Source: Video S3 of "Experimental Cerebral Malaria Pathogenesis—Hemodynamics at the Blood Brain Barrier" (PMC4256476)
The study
The authors use intravital confocal microscopy through a craniotomy to film small blood vessels in the brain cortex of living, anaesthetised young CBA/CaJ mice. They compare mice infected with Plasmodium berghei ANKA (PbA), which develop experimental cerebral malaria (ECM), with mice infected with P. yoelii 17XL, which develop very high parasitemia without neurological signs, and with uninfected mice.

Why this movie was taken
It is one of a set examining blood flow in different vessel types and infections. This one is from a PbA-infected mouse with ECM; the vessel of interest is a cortical arteriole, running horizontally across the field. Evans blue, injected intravenously, marks the vascular lumen (red). Blood cells are unstained and appear dark; fast-moving ones can appear as streaks. The other vessels in the field are not identified in the caption. Single panel, 20 frames, with a printed clock from 0.00 to 30.97 s (about 1.6 s apart if evenly spaced). Scale bar 20 µm.

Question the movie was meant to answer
How do blood cells move through the arteriole in a mouse with ECM, and how much of the vessel's width does the flow use?

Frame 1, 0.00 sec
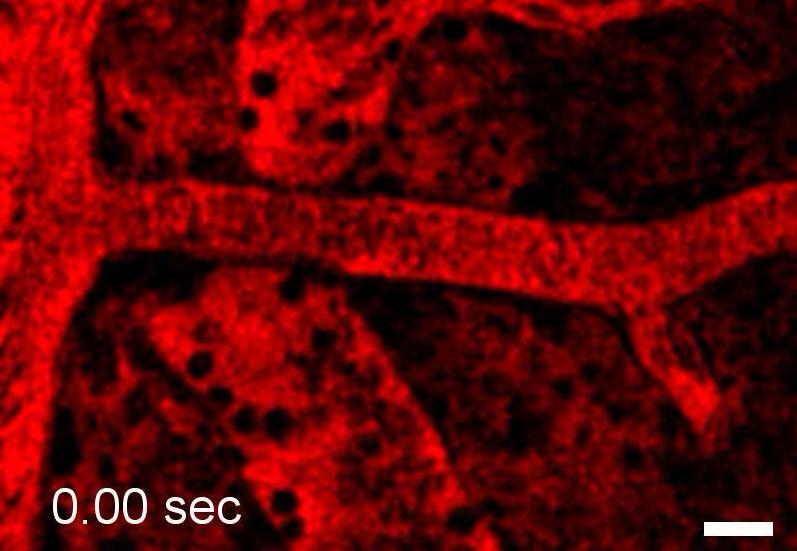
The arteriole crossing the field carries blood under pressure toward the cortical capillary bed, and its muscular wall sets how much passes. It joins a wider trunk at one end and gives off a short, narrow branch at a fork near the other, though flow direction cannot be read from a still. Evans blue binds plasma albumin, so unstained red cells and leukocytes register as gaps in the labelled plasma. In ECM, other work finds leukocytes arrested in cortical postcapillary venules, which also leak Evans blue (PMC3486917), and adherent leukocytes raising venular resistance (PMC3118350). The movie asks whether the arteriole suffers similarly.

At this moment the arteriole looks open. Its lumen, 20–23 µm across, is filled by labelled plasma from wall to wall, with fine mottling and short streaks but no distinct round cell parked at either wall. That texture suits red cells moving too fast to be resolved during the scan, but only later frames can show motion.

Sharply outlined dark cells, roughly 6–8 µm across, sit in broad, dye-rich areas on both sides of the arteriole. They are possibly leukocytes held in a venule that crosses it, but neither cell type nor vessel is marked. Much of the surrounding tissue also carries a dimmer, mottled stain, probably albumin-bound dye that has leaked through the blood-brain barrier.

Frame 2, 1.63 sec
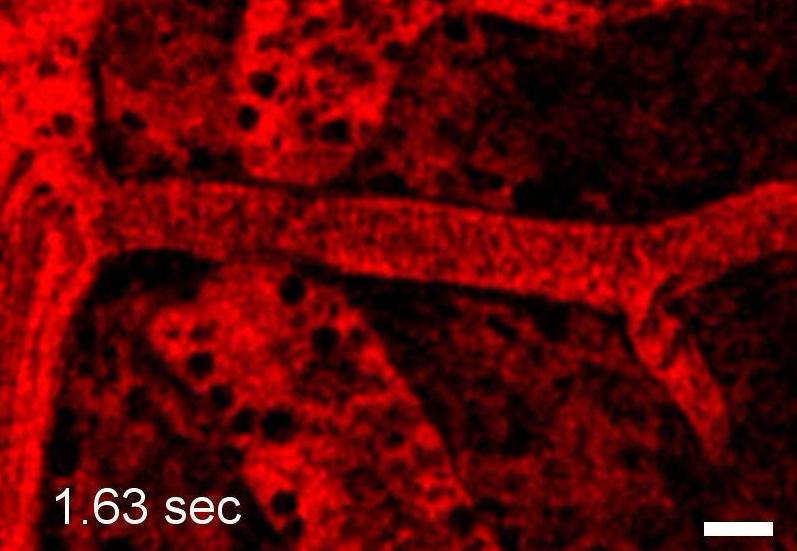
The arteriole keeps carrying blood across its whole width: its plasma-filled lumen keeps its calibre, the fine mottling is completely rearranged, and no cell is held at either wall. That fits red cells streaming past too fast to follow from one frame to the next. The short branch shows a dark gap at its neck, probably passing cells, with plasma still continuous beside it.

The wider trunk behaves differently. Above the junction, where it showed only streaks before, it now shows discrete dark cells, while below an arched border at the junction it carries long streaks parallel to its walls. Cells in the upper segment were probably moving slowly enough to be resolved, perhaps because flow there dipped briefly or streams meet or divide at the junction.

In the broad dye-rich areas flanking the arteriole, most of the large round cells have not moved in 1.6 s, while the smaller dark profiles around them have changed. This favours a vessel crossing the arteriole, with adherent cells, probably leukocytes, amid drifting red cells. The dimmer tissue around these vessels keeps much the same mottled pattern, as expected of dye that has leaked out of the blood and no longer flows.

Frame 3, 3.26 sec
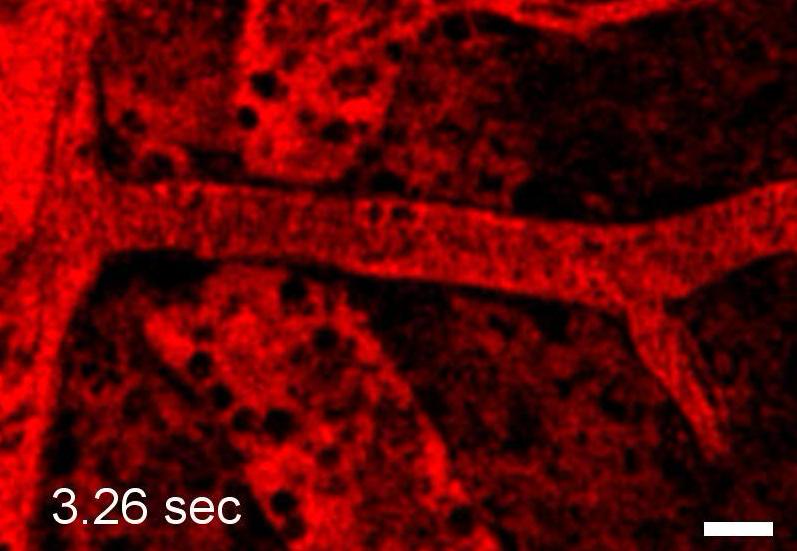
The arteriole keeps perfusing at full bore: its lumen is still about 20 µm wide, and its mottling has been replaced again without any large cell lodging in it. Two small dark profiles now lie just inside one wall, midway along. They are probably red cells in the slower layer near the wall, although the dye-rich vessel flanking the arteriole seems to cross there and could contribute them. Only cells that stay put would count as adherent.

The trunk's slow phase was brief. Its upper segment has lost the discrete dark cells and now carries a plasma-rich stream beside a streaked, cell-bearing one, as in laminar flow with little mixing. Below the junction, coarse mottling has replaced the long streaks, so speed or cell content varies locally. The short branch now shows streaks along its axis, consistent with brisk flow.

In the flanking vessel, the large round cells hold position for a second interval while smaller profiles change around them, strengthening the case for adherent leukocytes.

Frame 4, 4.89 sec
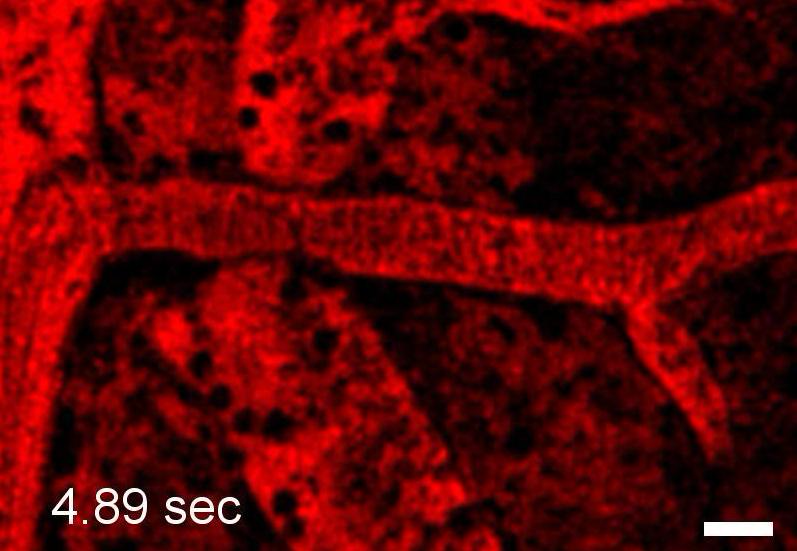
The arteriole still uses its full width for flow. The two small profiles just inside its wall are gone within 1.6 s, so they were passing cells, probably red cells, rather than adherent ones. The lumen remains about 20 µm wide, with its mottling replaced again and crossed by fine transverse stripes, as expected when cells outrun the scan.

At the junction, a curved dark border now separates the plasma-rich upper trunk from a cell-bearing stream that appears continuous between the arteriole and the lower trunk. Discrete dark cells have reappeared above this border. Slowing in the upper segment therefore seems intermittent, not the single brief phase I suggested earlier. Probably most fast flow turns between arteriole and lower trunk, leaving the upper segment slower, though partial overlap of vessels at different depths could look similar.

In the flanking vessel, most large round cells hold position for a third interval while smaller profiles change around them, still favouring adherent leukocytes amid moving red cells.

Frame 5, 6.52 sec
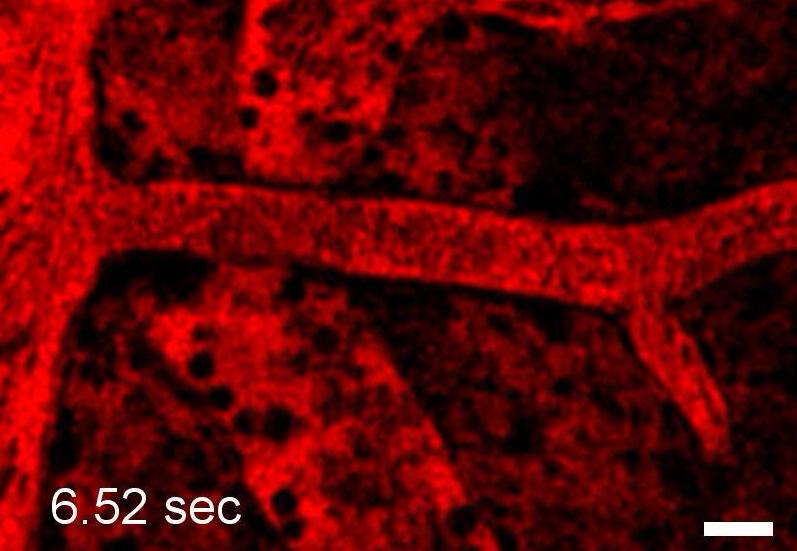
The arteriole keeps its full bore, still about 20 µm wide with rearranged mottling and no cell lodged at the wall, so this interval adds no sign of obstruction in it.

The junction has changed. The curved dark border and the discrete cells above it are gone, and the upper trunk now carries long streaks parallel to its walls, continuous with the cell-bearing lumen at the junction. Faster flow has probably resumed there, carrying away the slower, plasma-rich pocket. Such switching could reflect shifting flow division or the heartbeat sampled at different phases. Fixed overlap of vessels, which I raised earlier, fits less well because the border came and went, though a small focal shift could still contribute.

The short branch retains its axial streaks, so it is still perfused. In the flanking vessel, most large round cells keep their places for a fourth interval while neighbouring profiles change, making sustained adhesion of probable leukocytes more convincing.

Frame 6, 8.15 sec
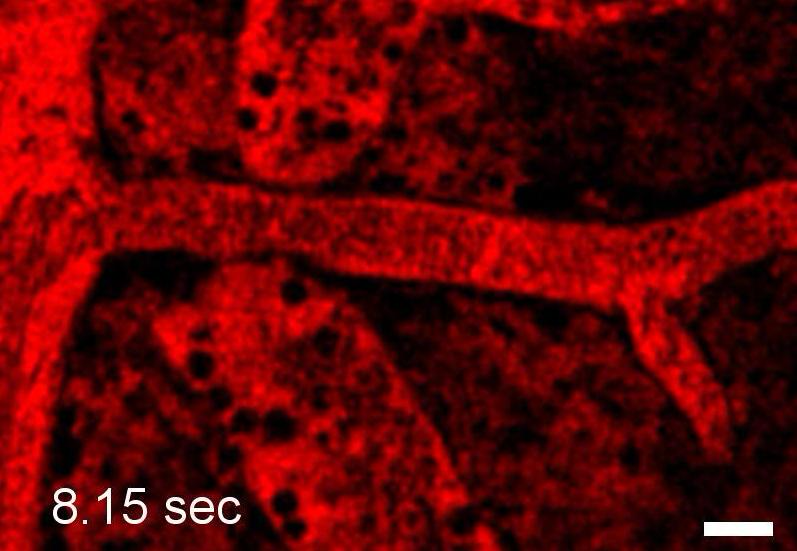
The arteriole still delivers blood across its full lumen, about 20 µm wide. Its mottling is again rearranged, with a brief oblique plasma-rich patch midway along, and no large cell is lodged at the wall.

At the junction, the upper trunk has returned to a plasma-rich state, with a few small dark cells resolved just above a curved boundary. Below it, a streaked, cell-bearing stream bends between the arteriole and lower trunk. The boundary's return at much the same site supports repeated switching between slow and fast flow there, probably from shifting flow division, although sparse frames cannot reveal its rhythm.

In the flanking vessel, most large round cells hold for a fifth interval, as expected of adherent leukocytes. One beside the arteriole stands out more clearly, but a fainter profile was already there, so a slight focal shift fits better than new arrest. Along one margin, smaller, partly ring-like profiles have changed, probably red cells moving slowly enough to resolve, beside a thin plasma layer at the wall.

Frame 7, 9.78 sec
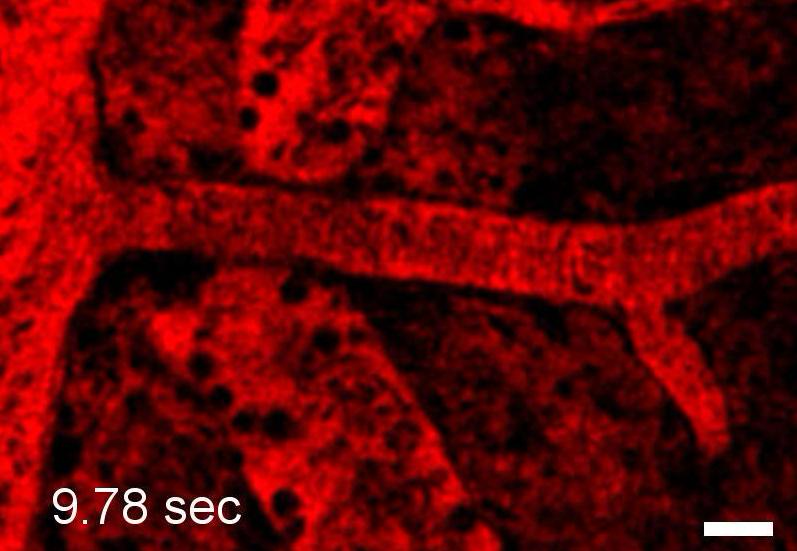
The arteriole keeps its whole bore open to flow. Its lumen is still about 20 µm wide, its mottling is rearranged, and no large cell is held at the wall. A few fine curved profiles now show near the fork, probably red cells distorted by moving during the scan; only persistence would suggest arrest.

At the junction, the curved boundary has dissolved again, and plasma-rich blood continues from the upper into the lower trunk along the wall opposite the arteriole. That blood carries short, oblique dark profiles, not the long streaks of 6.52 sec, so cells there are probably moving at moderate speed. My two-state picture of slow and fast flow was too simple: stream mixing and local cell content vary too.

In the flanking vessel, most large round cells hold for a sixth interval while smaller profiles rearrange, still favouring adherent leukocytes. One beside the arteriole has blurred without leaving, more consistent with a small focal shift than detachment.

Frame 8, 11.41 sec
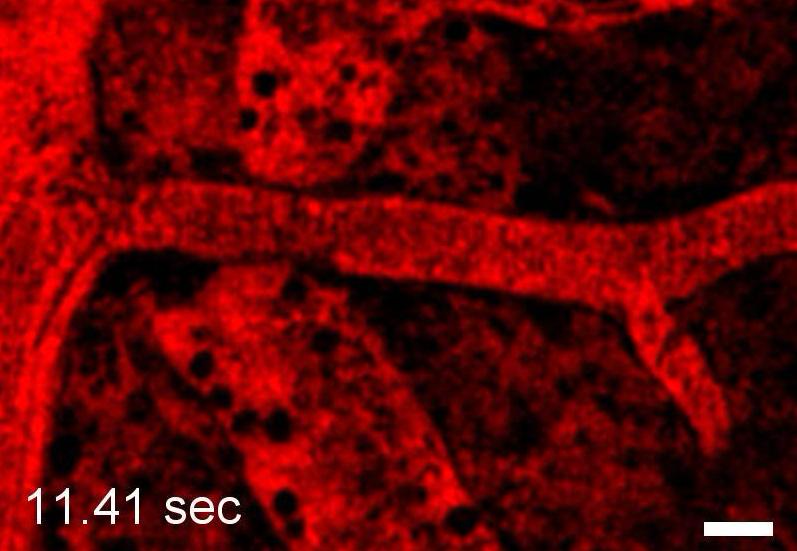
The arteriole still uses its whole bore for flow: its lumen remains about 20 µm wide, and the mottling is new again. The curved profiles near the fork are gone, so they were passing cells rather than arrested ones.

At the junction, cells again appear to follow the bend between arteriole and lower trunk, drawn out as long dark streaks along the inner curve with a thin plasma layer between them and the wall. At the opposite corner, where arteriole meets upper trunk, small irregular profiles are resolved instead. This contrast suggests faster flow around the bend and a slower or recirculating pocket at the corner, though direction remains unreadable.

The short branch shows coarser, patchy profiles and an oblique dark gap instead of fine axial streaks. A cell or cluster was probably passing more slowly; only persistence would suggest plugging.

In the flanking vessel, most large round cells hold for a seventh interval while smaller profiles change, still favouring adherent leukocytes.

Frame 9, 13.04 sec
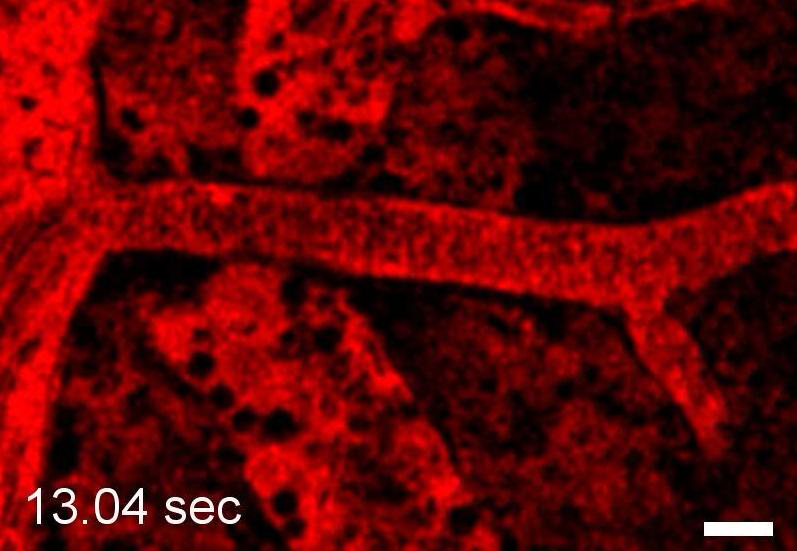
The arteriole still perfuses at full bore: its lumen is about 20 µm wide, the mottling is new, and no large cell is held at the wall. A small plasma-rich patch against one wall near the junction is probably a momentary gap between passing red cells.

The upper trunk has become plasma-rich again, with a few discrete dark cells above a curved boundary, while a streaked stream bends between arteriole and lower trunk. The irregular profiles at the corner are gone, and faint streaks there run parallel to the trunk wall, so the slow pocket I placed at that corner is not fixed. Slower blood now seems to lie farther into the upper trunk.

The short branch has lost its oblique gap and regained fine axial texture, so whatever passed through did not plug it.

In the flanking vessel, most large round cells hold for an eighth interval. A paired profile beside the upper trunk looks slightly sharper, but it was already there and lies in the static, dye-stained tissue between the vessels. It is therefore more probably a perivascular or tissue cell than one arrested in the stream.

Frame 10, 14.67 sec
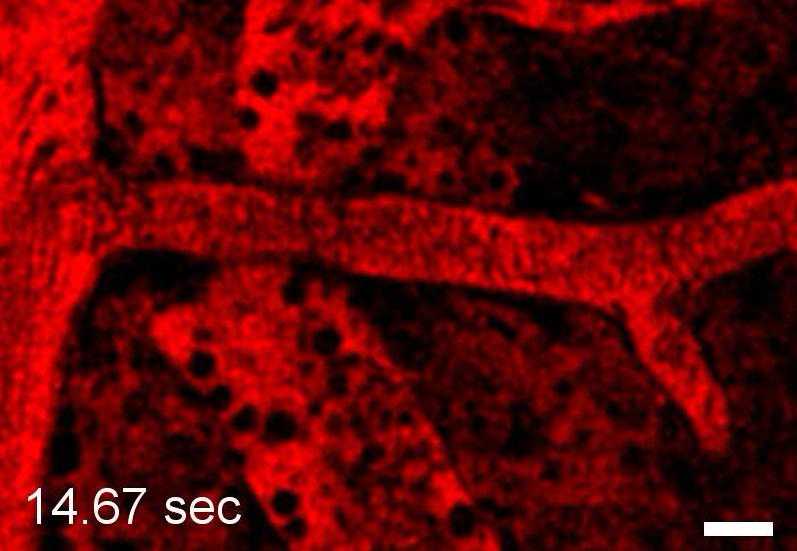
The arteriole still fills its whole bore with moving blood: its lumen remains about 20 µm wide, the plasma-rich patch near the junction has gone, and no large cell is held at the wall. Where the flanking vessel meets it, the arteriole is dimmer, as it has been since the start, without narrowing. A lasting effect of the crossing, such as shading by overlying blood, is therefore more likely than constriction.

At the junction, a cell-rich stream now arches from the arteriole's mouth into the trunk. Coarse small profiles are resolved at the mouth, while cells in the upper trunk appear as oblique, elongated profiles. The lower trunk is plasma-rich with fine axial streaks. Slower, resolvable cells therefore shift between trunk and arteriole mouth, probably as the streams divide or meet differently from moment to moment.

In the flanking vessel, most large round cells hold for a ninth interval, while many small profiles, some ring-like, have rearranged around them. This still fits slowly moving red cells passing adherent leukocytes.

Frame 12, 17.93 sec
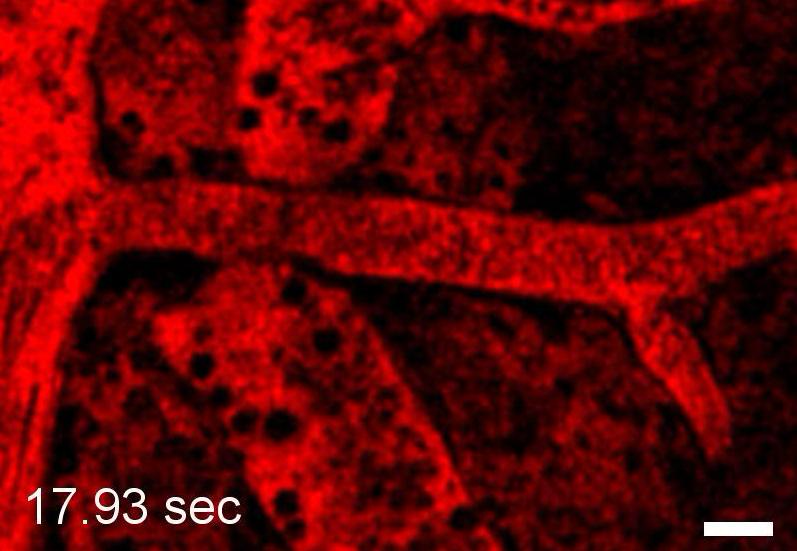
The arteriole keeps its whole bore, about 20 µm wide, open to flow through these 3.3 seconds: its mottling is replaced again and no large cell lodges at the wall. A fine curved dark line crossed its mouth midway through the interval and then vanished, so it was probably a passing boundary between streams or a cell distorted by the scan, not an obstruction.

The trunk has returned to its recurring split. Its upper segment is plasma-rich with a few faint, rounded cells, while a cell-bearing stream joins the arteriole to the lower trunk. There, long dark streaks lie beside a thin plasma layer along the inner wall, consistent with fast cells travelling away from the wall.

The short branch briefly carried coarse dark streaks along its axis, then regained fine texture, so its cells passed without plugging it.

In the flanking vessel, most large round cells still hold position while smaller profiles rearrange, and a clearer plasma layer lines one margin. Probable adherent leukocytes therefore remain confined to this slower vessel.

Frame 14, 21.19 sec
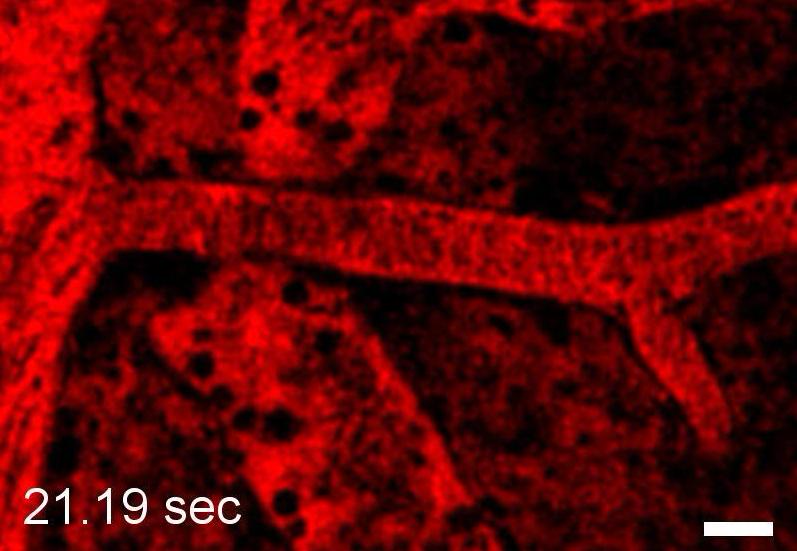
The arteriole still carries blood through its whole bore, about 20 µm wide. Its texture is replaced at each step, with fine transverse stripes now prominent, and no large cell stays at its wall.

The trunk passed through a faster-looking phase before its streams separated again. Long streaks first lined its upper segment, then gave way within 1.6 s to plasma-rich blood carrying a discrete, elongated dark cell near the wall. Below a renewed boundary, short profiles roughly 10 µm long now follow the bend between arteriole and lower trunk. Cells there are probably moving slowly enough to be partly resolved, so this bending stream is not always the fast one.

The short branch briefly held small resolved cells, then regained fine texture, so it remains perfused. In the flanking vessel, most large round cells hold while smaller profiles change. A few blur without leaving their sites, suggesting slight focal drift rather than detachment of these probable leukocytes.

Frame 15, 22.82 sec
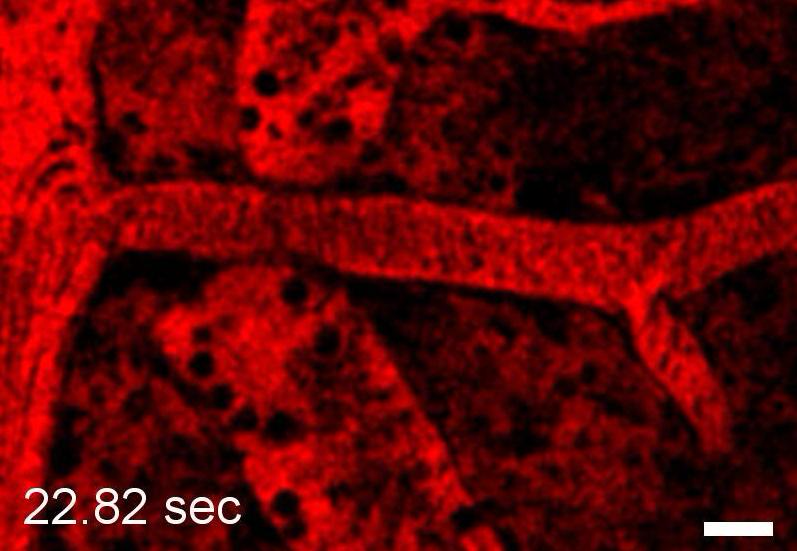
The arteriole keeps its whole bore open to flow, still about 20 µm wide with replaced mottling. A few small dark profiles near one wall midway along are probably passing red cells, and no large cell is held there.

At the junction, blood now shows the shape of its turn. Several nested, curved dark profiles, the longest about 12–15 µm, arch across the upper edge of the stream bending between arteriole and lower trunk, while a few small cells sit in plasma-rich blood above. The longest is about twice a mouse red cell's diameter, so the arcs are probably cells, single or in file, following curved streamlines and drawn out by moving during the scan. In the lower trunk, long streaks have replaced the short profiles beside a clear plasma layer at the inner wall, so faster flow there has probably resumed.

The short branch again carries coarser profiles, without evident plugging. In the flanking vessel, most large round cells hold while smaller ones rearrange, still favouring adherent leukocytes.

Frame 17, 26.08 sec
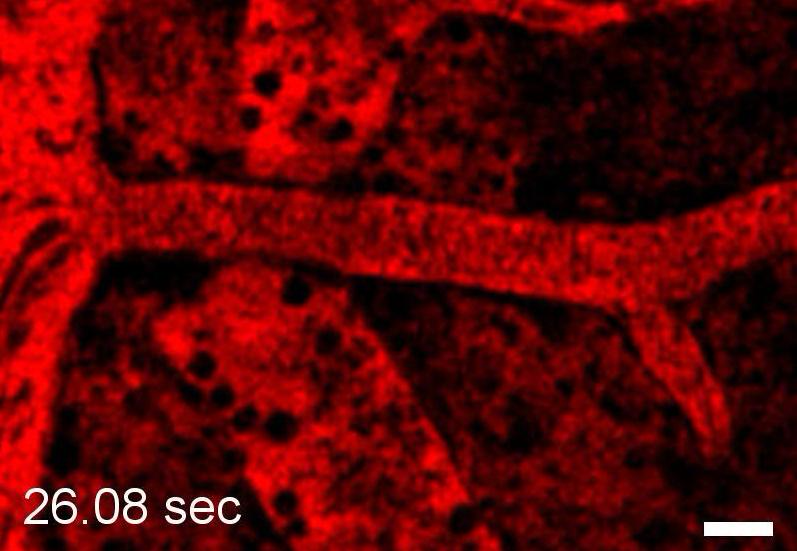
The arteriole keeps its whole bore, about 20 µm wide, open to flow. Its mottling is replaced at both steps and no large cell lodges at the wall.

At the junction, the nested arcs vanished within 1.6 s, giving way to fine texture with axial streaks in the upper trunk, so they were passing cells. The stream split has since returned: small irregular cells sit in plasma-rich blood above, while broad dark bands over 20 µm long follow the inner curve into the lower trunk. Far longer than one mouse red cell, the bands are probably trains of cells, or single cells stretched by moving during the scan. The plasma layer between them and the wall is cell-poor, not blocked.

A small resolved profile in the short branch has gone and axial streaks have returned, so it stays perfused. In the flanking vessel, most large round cells hold. A rounder dark profile beside their row lies in the unlabelled strip along the vessel's margin, which has been dark throughout. It is more probably part of the wall, or a cell in or just outside it, than a newly arrested cell in the stream.

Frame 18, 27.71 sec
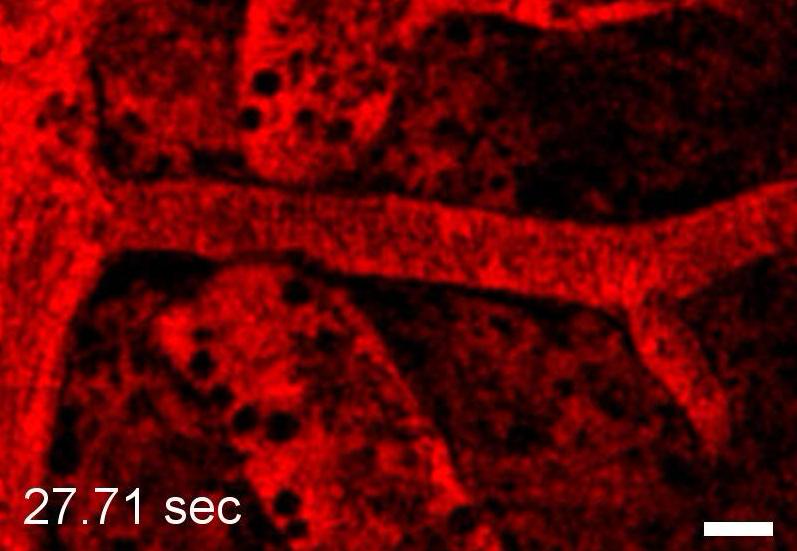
The arteriole still moves blood through its whole bore, about 20 µm wide. Its mottling is replaced again, with fine transverse stripes near the fork, and no large cell lodges at the wall.

At the junction, the broad dark bands have cleared within 1.6 s, so they were passing cells. Finer axial streaks now fill the lower trunk beside the persistent plasma layer at the inner wall, as expected if fast cells still travel mainly away from it. In the upper trunk, a loose cluster of small profiles lies near the wall on the arteriole's side, close to the previous irregular ones but rearranged. These are probably red cells in a slow pocket; frames this sparse cannot show whether they are the same cells. The boundary below them is now indistinct, so slow cells can be present without a sharp split between streams.

In the flanking vessel, most large round cells hold. The rounder profile beside their row has lost its outline while the marginal strip it lies in stays dark, more consistent with a slight focal change at the wall than with a cell arriving and leaving.

